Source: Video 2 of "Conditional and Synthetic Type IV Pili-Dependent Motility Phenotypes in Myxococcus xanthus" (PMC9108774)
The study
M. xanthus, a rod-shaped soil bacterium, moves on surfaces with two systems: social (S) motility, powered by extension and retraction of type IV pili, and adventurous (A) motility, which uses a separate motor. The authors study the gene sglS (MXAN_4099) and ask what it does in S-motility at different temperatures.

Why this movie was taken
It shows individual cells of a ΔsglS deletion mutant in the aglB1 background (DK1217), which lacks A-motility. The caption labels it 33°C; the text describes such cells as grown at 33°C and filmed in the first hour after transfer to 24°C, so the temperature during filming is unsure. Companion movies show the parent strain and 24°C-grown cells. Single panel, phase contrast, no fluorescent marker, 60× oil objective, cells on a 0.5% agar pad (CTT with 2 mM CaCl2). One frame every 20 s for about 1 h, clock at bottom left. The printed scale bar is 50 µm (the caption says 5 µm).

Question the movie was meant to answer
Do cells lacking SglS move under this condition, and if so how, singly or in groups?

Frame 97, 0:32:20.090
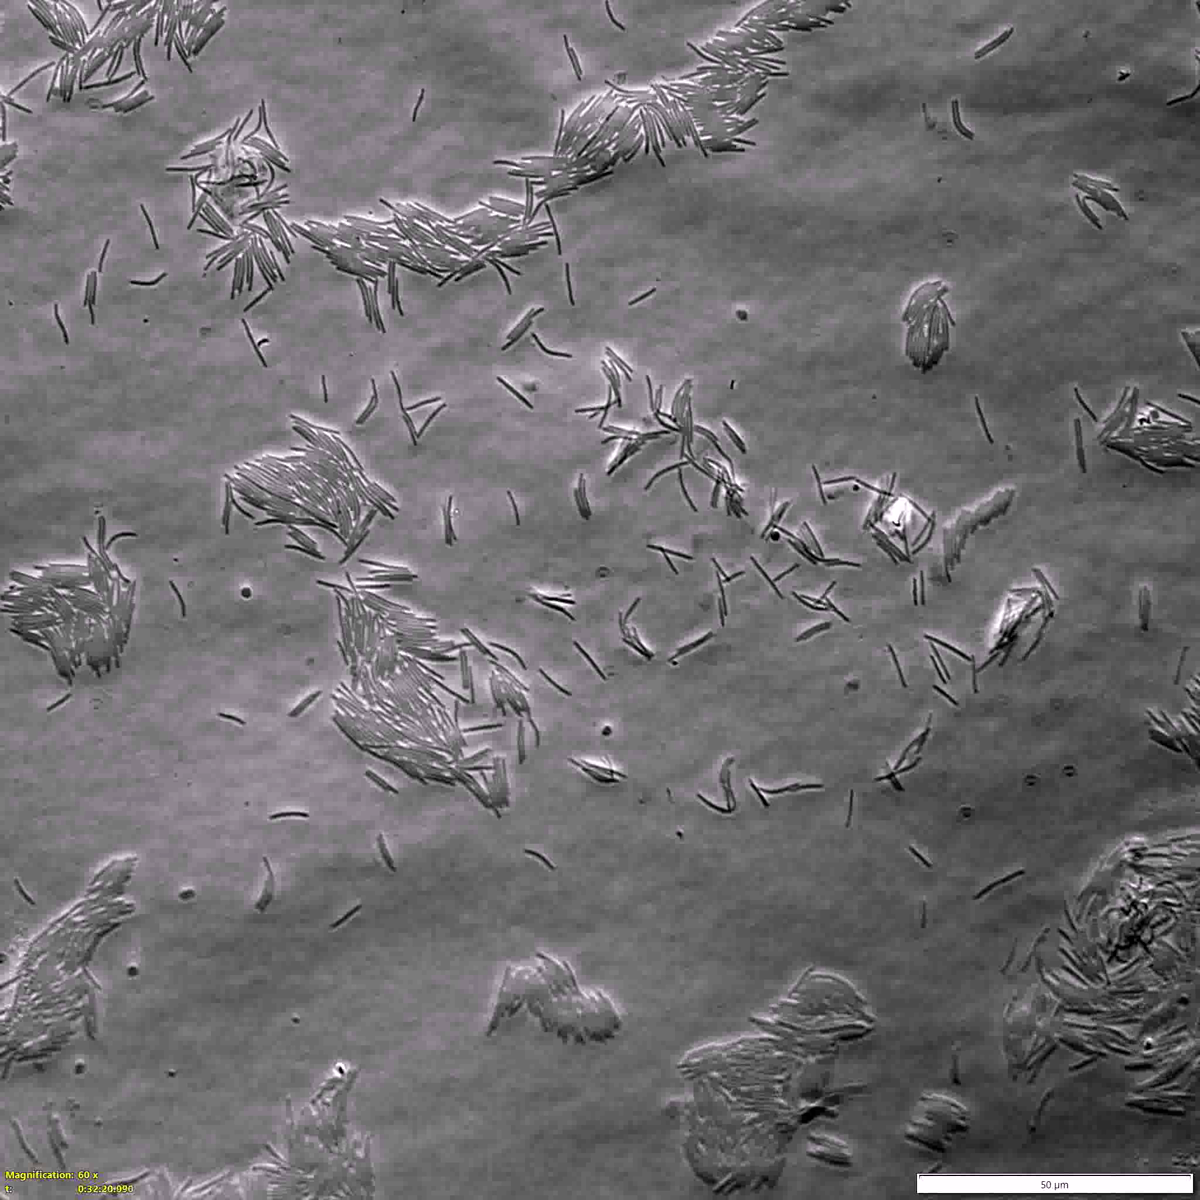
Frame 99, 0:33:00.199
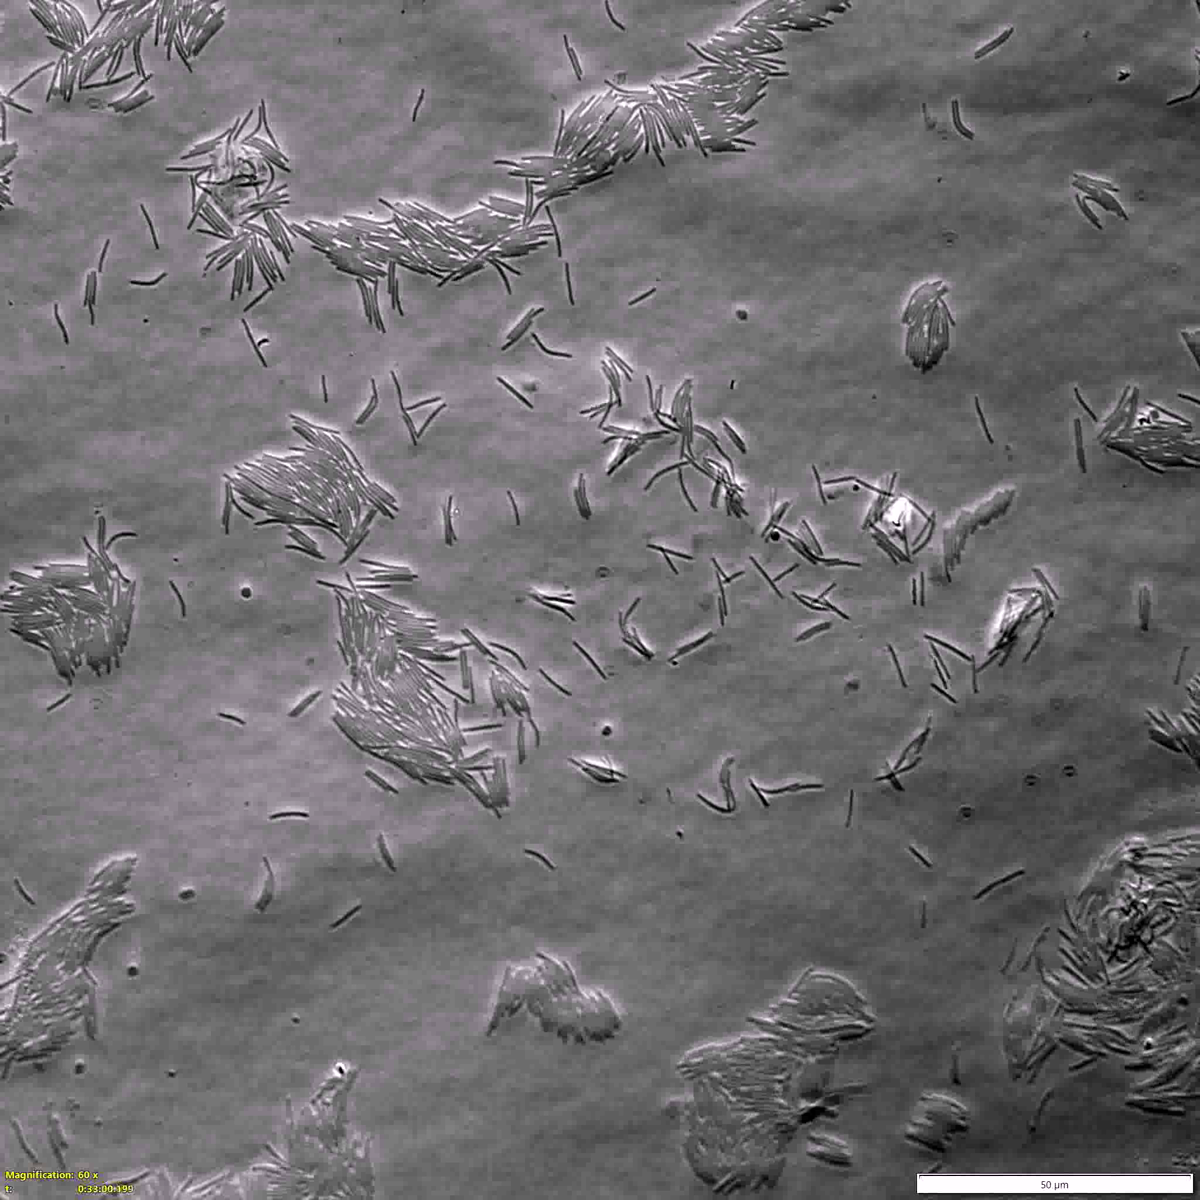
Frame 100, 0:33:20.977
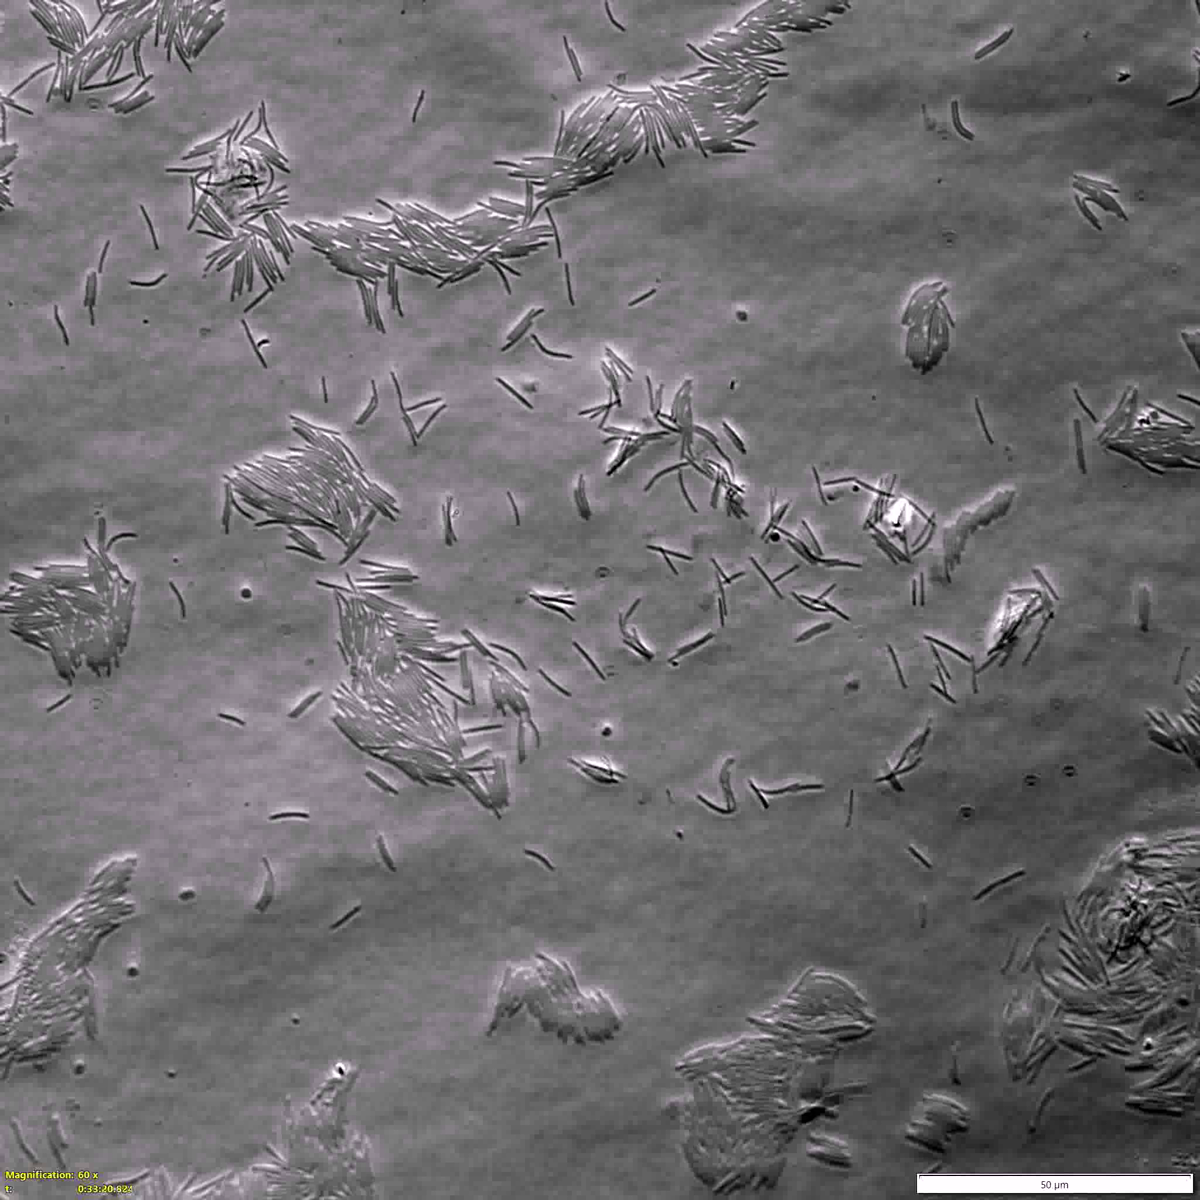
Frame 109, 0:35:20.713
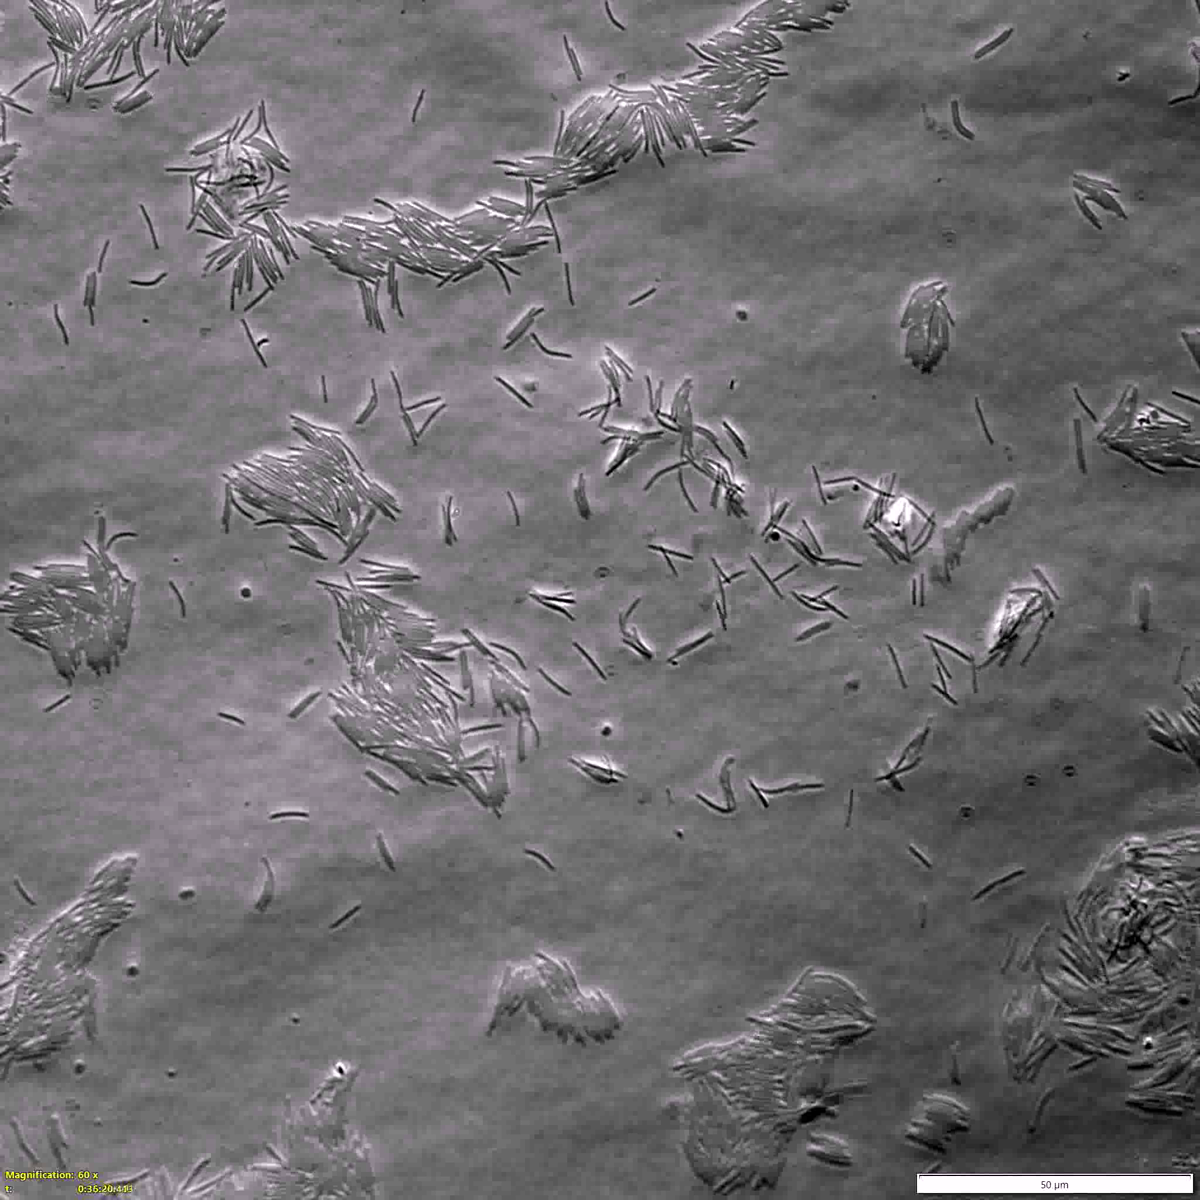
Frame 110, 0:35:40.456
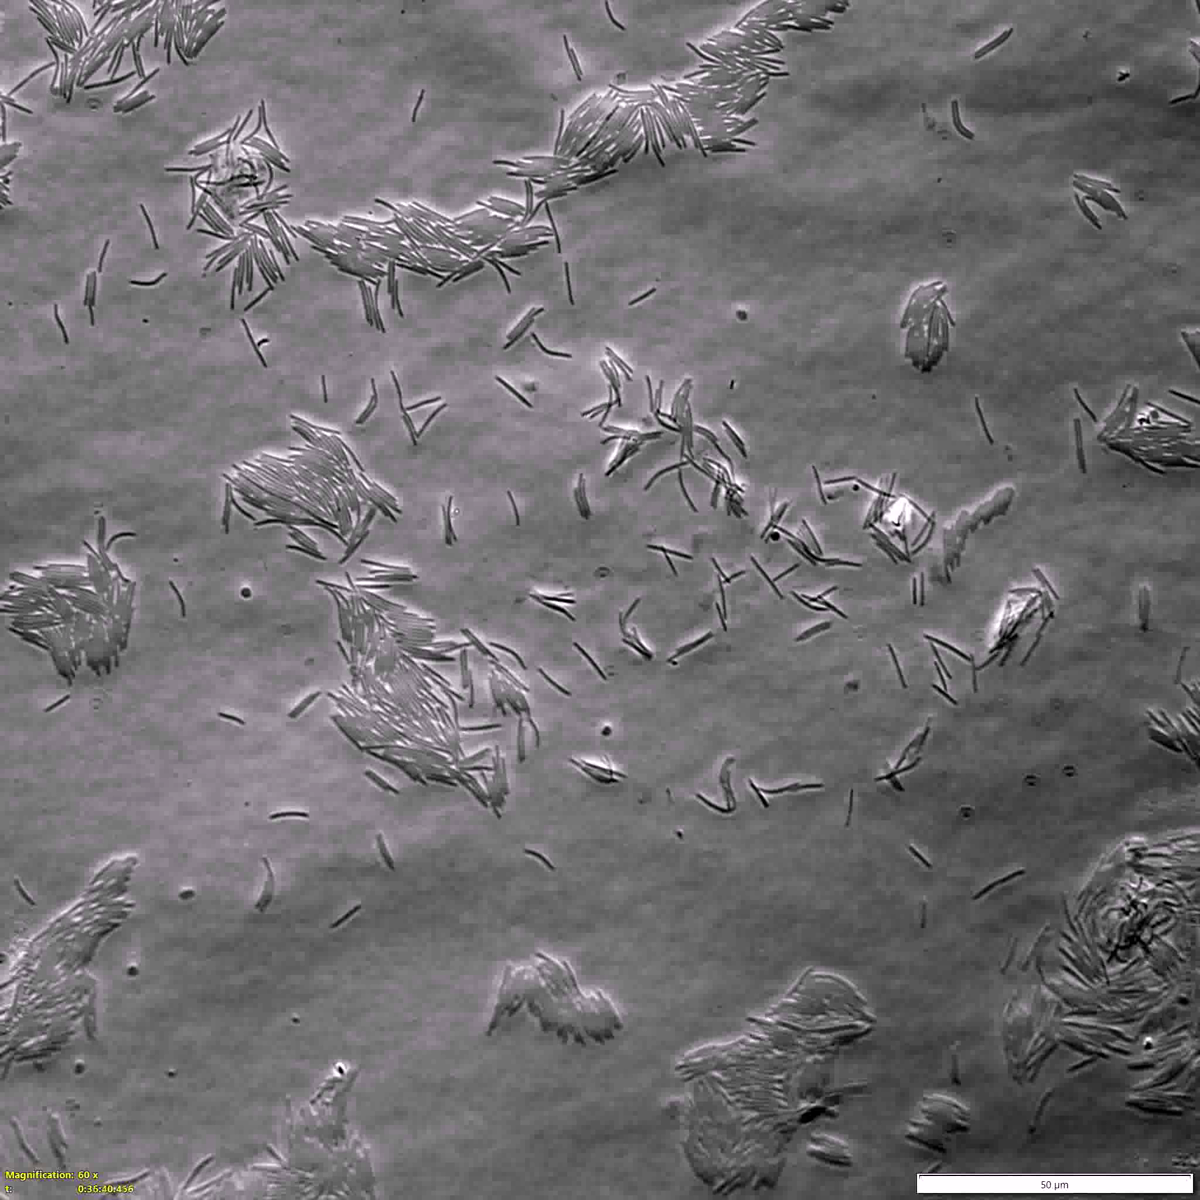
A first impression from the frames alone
Raft edges wake up late in the hour while lone rods stay fixed. Seen: raft margins hold almost the same outline for the first third of the movie. Single rods then slide in and out, and by about frames 145-181 several rafts are more splayed, with individual cells better outlined. Most isolated rods in the same field still move less than a micrometre. Inference: a block on pulling is slowly lifted where cells touch. Recovery of pilus function after the temperature shift, local build-up of exopolysaccharide, or a thinning film freeing packed cells would each do this. The first would mean that the defect without SglS is reversible within an hour, which would give a time constant for the temperature effect.

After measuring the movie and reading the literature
Packed mutant bacteria slowly start shuffling within an hour
In one field of bacteria lacking the motility gene sglS, 11 of 15 packed rafts but only 3 of 37 lone cells grew clearly more restless over the hour on agar, yet the normal parent strain also speeds up over its hour, so the movie does not show that this gene's defect is being lifted.

What is missing comes first: no pilus-less strain, no second field of this strain at this condition, and no temperature record. The cause is therefore untested.

What is seen is real. Packed groups of sglS-mutant cells become more restless during the hour while most lone rods do not. By a fixed criterion 11 of 15 rafts rise and 3 of 37 lone rods do. Splitting cells by local cover gives the same result: packed cells rise about four-fold, sparse cells do not. The movement is slow, 0.07-0.15 um/min at the end in seven of nine boxes, incoherent and mostly along cell axes. In position, 31 of 32 lone rods shift less than half a micrometre. Contrast, clock and pad deformation do not account for it.

Parts of the description do not hold. Raft interiors are at least as active as edges. There is no start at frame 97: 8 of 15 rafts had already doubled within the first 115 frames. The clearer outlines are partly compression. Four rafts fail the criterion. A pooled lone-rod measure rose in ratio much as the rafts did, but a few rods cause that.

The proposed meaning cannot be decided. The parent strain, under the same temperature label, more than doubles its activity too (0.121 to 0.269 in packed cells), with cover unchanged. Cells kept at 24°C rise only slightly, near the ceiling of the measure. Something common to both strains after transfer, such as acclimation or EPS deposition, is enough to explain a rise, so no SglS-specific time constant follows. In the double mutant 0 of 3 rafts rise, which speaks against growth pressure and film loosening, but that pad was about five hours old. Growth is not negligible: rafts spread 8-11%. Tests for active sliding and reversal were uninformative.

The paper already reports that the defect is reversible, that about 1% of mutant cells move a cell length in the first hour, and that flares return at about eight hours. It does not plot activity within the hour or compare packed with lone cells. The nearest other paper opened describes a density-dependent lag before S-motile colonies expand.

I commit to a weak post-transfer rise in active movement, shared with the parent (about 0.5). Early SglS-specific recovery remains possible (about 0.2). Parent and pilA strains on pads of the same age, in several fields at controlled temperature, would decide.

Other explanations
1. SglS-specific recovery of pilus retraction after cooling (about 0.2). For: the paper reports reversal at 24°C, flares at about 8 h; 24°C controls rise less. Against: the parent also rises, from a much higher base; temperature during filming uncertain; controls are partly near ceiling.
2. Thinning or drying film freeing packed cells (about 0.15). For: stage drift speeds up late; a raft-only effect fits capillary release; no pilus-less control. Against: field deformation at most 0.16%; motion incoherent; no rise in 3 double-mutant rafts, on an older pad.
3. Growth pushing (about 0.12). For: raft footprint up about 8-11%, lone rods about 6% longer, gaps return in only 13-25% of cases; using a published model growth rate of 0.173/h I estimate at most 0.03-0.06 um/min at a 20 um raft rim, not negligible. Against: steady growth would not rise several-fold; 2-11% of pixels exceed 0.3 um/min late in seven of nine boxes.
4. Drift, focus, codec or splice as the whole cause (about 0.03): measured and insufficient; codec does affect apparent outlining.

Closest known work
PMC9108774 (source, opened, nearest): same strain and shift; reports that the defect is reversible over hours and that few cells move in the first hour. Left as new: an activity curve within the hour and its concentration in 11 of 15 rafts versus 3 of 37 lone rods.
PMC4928896 (opened, passages): S-motility needs close cells, isolated cells do not translocate, and expansion has a density-dependent lag attributed to EPS build-up. Same kind of contact-dependent lag; differs in being colony scale, over hours to days, in S-motile cells.
PMC13584747 (opened, passages): pilU mutants, temperature-sensitive like sglS and sglT, show rare, transient, non-productive movements. Same kind of residual movement; no rise with time seen in the passages read.
PMC3016331 and PMC4731782: not opened, search abstracts only.

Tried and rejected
Drift, focus and contrast, clock gaps and pad deformation were tested and rejected as causes. The antiparallel-neighbour test had too few pairs (0-6); reversal of tracked gaps showed no trend (13-25%). Splitting packed from sparse cells in Movies 1, 3 and 4 failed: too few sparse pixels, values missing or erratic. Lag-9 decorrelation is near ceiling in Movies 3 and 4, so lags 1 and 3 were used. Nearest-neighbour rod matching and a check's lone mask (which included background texture) were replaced. The pooled lone-rod ratio was replaced by per-rod values.

